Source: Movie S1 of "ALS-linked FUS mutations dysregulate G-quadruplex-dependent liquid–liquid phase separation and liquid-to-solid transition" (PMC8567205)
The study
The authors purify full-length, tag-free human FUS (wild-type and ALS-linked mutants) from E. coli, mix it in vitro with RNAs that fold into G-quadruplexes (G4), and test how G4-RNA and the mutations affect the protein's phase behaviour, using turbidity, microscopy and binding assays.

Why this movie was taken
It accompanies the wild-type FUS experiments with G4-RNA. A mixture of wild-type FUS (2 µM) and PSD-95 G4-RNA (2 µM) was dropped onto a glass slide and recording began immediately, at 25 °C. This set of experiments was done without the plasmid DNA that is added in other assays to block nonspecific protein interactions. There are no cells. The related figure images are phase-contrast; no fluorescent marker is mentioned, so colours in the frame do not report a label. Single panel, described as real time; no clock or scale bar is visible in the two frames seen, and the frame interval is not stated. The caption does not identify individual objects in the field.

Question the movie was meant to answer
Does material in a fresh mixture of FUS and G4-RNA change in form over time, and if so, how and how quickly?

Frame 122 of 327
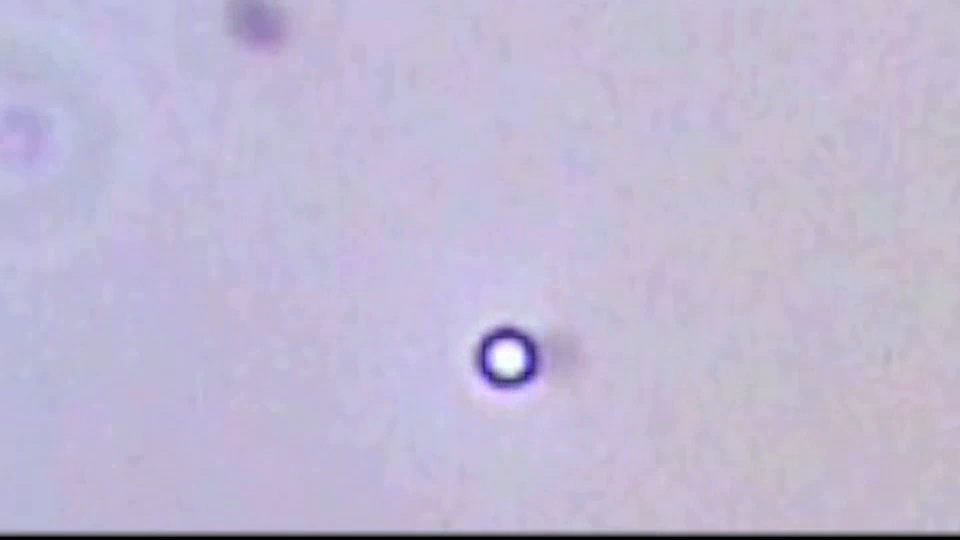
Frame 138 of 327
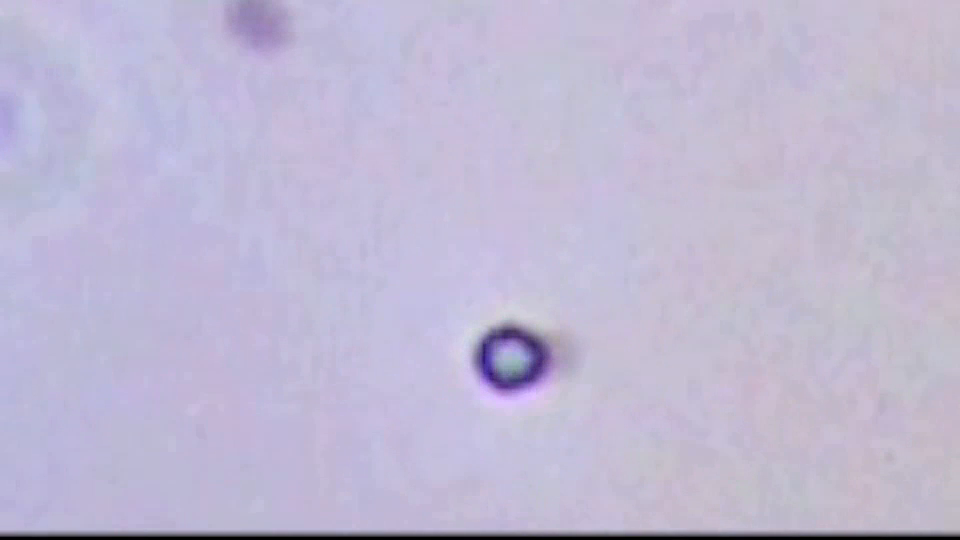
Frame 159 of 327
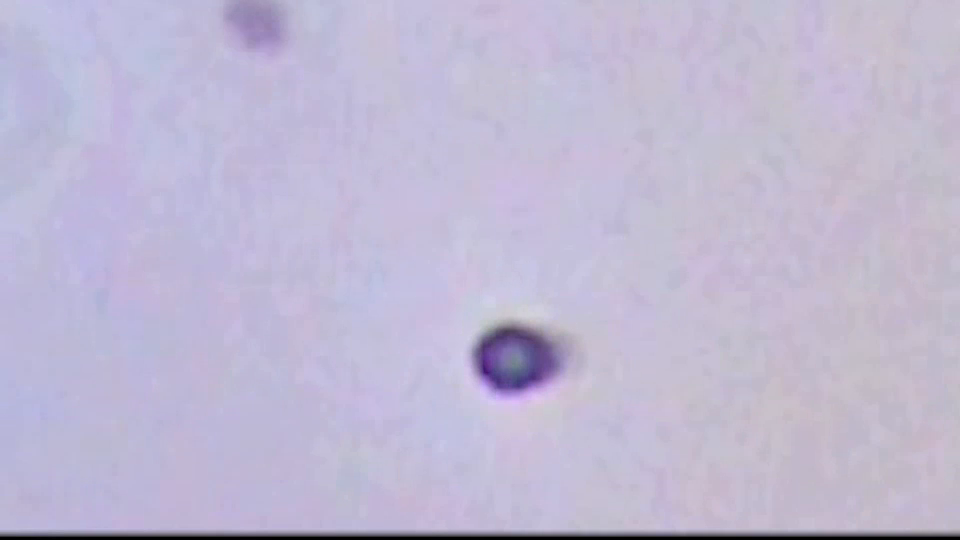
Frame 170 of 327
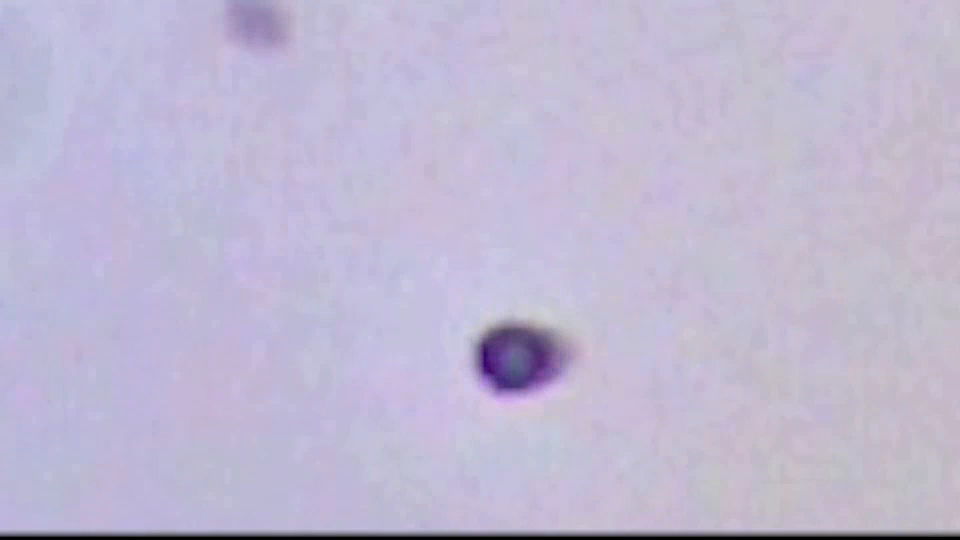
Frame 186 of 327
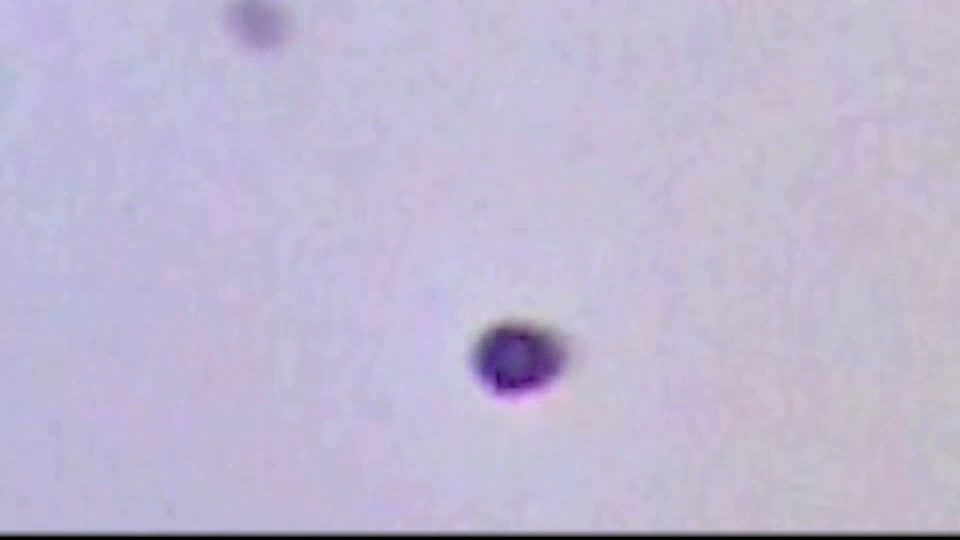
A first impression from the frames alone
The egg shape may be a roughly round enlarged body plus the neighbour's footprint, not a droplet drawn out of round. Seen in frames: between the start and the end, the outline moves outward by a modest, broadly similar amount on the three sides away from the neighbour. The large excess is only on the neighbour's side, and it stops at about where the neighbour's outer edge lay from frame 1. The last bright spot (about frames 150-177) sits at the original body's centre, not at the centre of the egg. Inference: if the neighbour's footprint is removed, the remaining body could still be close to circular. The long failure to round up would then say little about stiffness, because the elongation could come from an overlapping or attached stationary neighbour. This changes how much weight the 1.3 aspect ratio can bear as evidence for a solid.

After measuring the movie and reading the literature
Egg-shaped FUS clump is not simple overlap
In one droplet of FUS and RNA, the dark egg that forms has a circular free side and a lobe over a faint neighbouring speck, and the lobe is about two to three times too dark, and arrives too gradually, to be that speck simply showing beside a round body.

Movie S1 contains one converting FUS–G4-RNA droplet, beside a faint grey fixed spot. From about frames 114-138 its bright core fades, and it ends as a dark egg pointing at the spot. The first reader proposed that the egg is a round body plus the spot's footprint.

The geometry is confirmed for this one object. A circle fitted to the sides away from the spot has radius 41 px and misses by 0.7 px rms at the end. It is centred on the original droplet, 10 px from the egg's own centre. Free sides moved out 9-14 px, the spot's side 29 px. A fixed speck keeps its depth and sharpness, so refocusing is not the cause. The tip ends slightly past the spot's faint edge, which decides little.

The cause is not directly testable: there is no label, height information, clock or scale. What can be tested is simple overlap, and it fits poorly. An unchanged spot added to a symmetric body gives an aspect ratio of 1.00-1.14, against 1.29-1.31 observed. The lobe carries two to three times the spot's early optical density. One result goes the other way: if the spot's contrast is doubled, which non-additive phase contrast and halo masking might allow, the outer outline is reproduced, although the inner, darker contour is not. The stronger argument is timing. Darkening proceeds outward from the droplet from frame 130, while the far part of the spot is unchanged until about frame 185. I infer that the converting droplet extended over or into the neighbour's site (about 55%).

The other movies give a mixed answer on whether a neighbour is needed. Of three converting droplets not touching a dark spot, one in S3 became an egg of 1.24-1.42 on ground with no detectable spot, one in S2 reached 1.16-1.18, and one in S3 darkened completely at 1.08-1.13. Thus a neighbour is not required, and elongation is not a regular part of conversion either. S1 and the S3 egg both point right, so a shared directional influence is not fully excluded.

The reader's caution stands: 1.3 is weak evidence of stiffness here, since contact or one-sided spreading may set it. The paper does not rely on shape; it uses 1,6-hexanediol resistance. Fig 6C already shows a droplet merging with an aggregate without rounding up, and Figs 7E, S8 and S10 give no outline analysis. Contact-dependent aspherical condensates and pinning on slides are known. What remains is a correction to how one object is read.

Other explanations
1) Static overlap (the first reader's footprint), about 14%. For: circular free side; tip near the neighbour's early edge; residual in the neighbour's place; outline at -40 is matched if neighbour contrast is doubled. Against: unchanged neighbour gives AR 1.00-1.14; no single scale fits both -40 and -80; lobe fills in gradually from the droplet side.
2) Intrinsic one-sided collapse or spreading on glass, neighbour incidental, about 23%. For: S3 lone droplet, no dark spot at its site before landing (sector minima -0.2 to +0.4) or around it as a ring, AR 1.09-1.20 as ring to 1.24-1.42, centroid 10 px right while a fixed rod stayed within 1 px. S2 lone droplet 1.00-1.04 to 1.16-1.18, while its centroid moved about 9 px. Against: another S3 converter darkened (centre +40 to -151, area 905 to 1484 px) while staying at AR 1.08-1.13, so elongation is not a regular part of conversion; S3 lone was already slightly out of round as a ring.
3) Neighbour itself darkened or grew, about 6%. For: optical density rises at its site. Against: its outer part (x=570) is unchanged until frames 178-185 while the near side darkens from frame 130.
4) Optics, focus or flow, about 2%. Against: stable S1 speck and S3 rod; most isolated rings and dark bodies in S2 are AR 1.0-1.1. Not fully excluded: S1 and S3 eggs both point right.

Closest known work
Nearest: PMC8567205 (source, opened in passages, Figs 6, 7, S8-S10): same material; Fig 6C already shows contact between droplet and aggregate giving an unrounded composite. What is left: the outline decomposition of the S1 object and its neighbour. PMC8924231 (opened, passages): simulations; aspherical solid condensates attributed mainly to incomplete coalescence. Same logic that shape records contact history; differs as simulation without RNA G4 or glass. PMC8811844 (opened, passages): FUS LC condensates with arrested coalescence that remain liquid; same caution about shape, different fragment and trigger. PMC10586374 (opened, passages): condensates wet and pin on slides and bias fusion measurements; same confound, other proteins. PMC13309791 (opened, passages): discusses the source paper's two G4-RNAs; no outline analysis in passages seen. PMC11024109 (opened, passages): FUS liquid-solid transition; no matching shape analysis in passages seen.

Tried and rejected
Focus change and stage drift as causes. Unchanged static neighbour. Neighbour scaled by 1.5, 2, 3 with two fills for the hidden part: factor 2 matches at -40 only, so overlap is weakened, not eliminated. General optical elongation. Elongation as a regular part of conversion: rejected by the S3 first converter. First outline pass used a centre about 14 px too low, so directions come from a check. First S2 annulus and first S3 rod box were misplaced and redone. Stiffness from this aspect ratio: not obtainable.

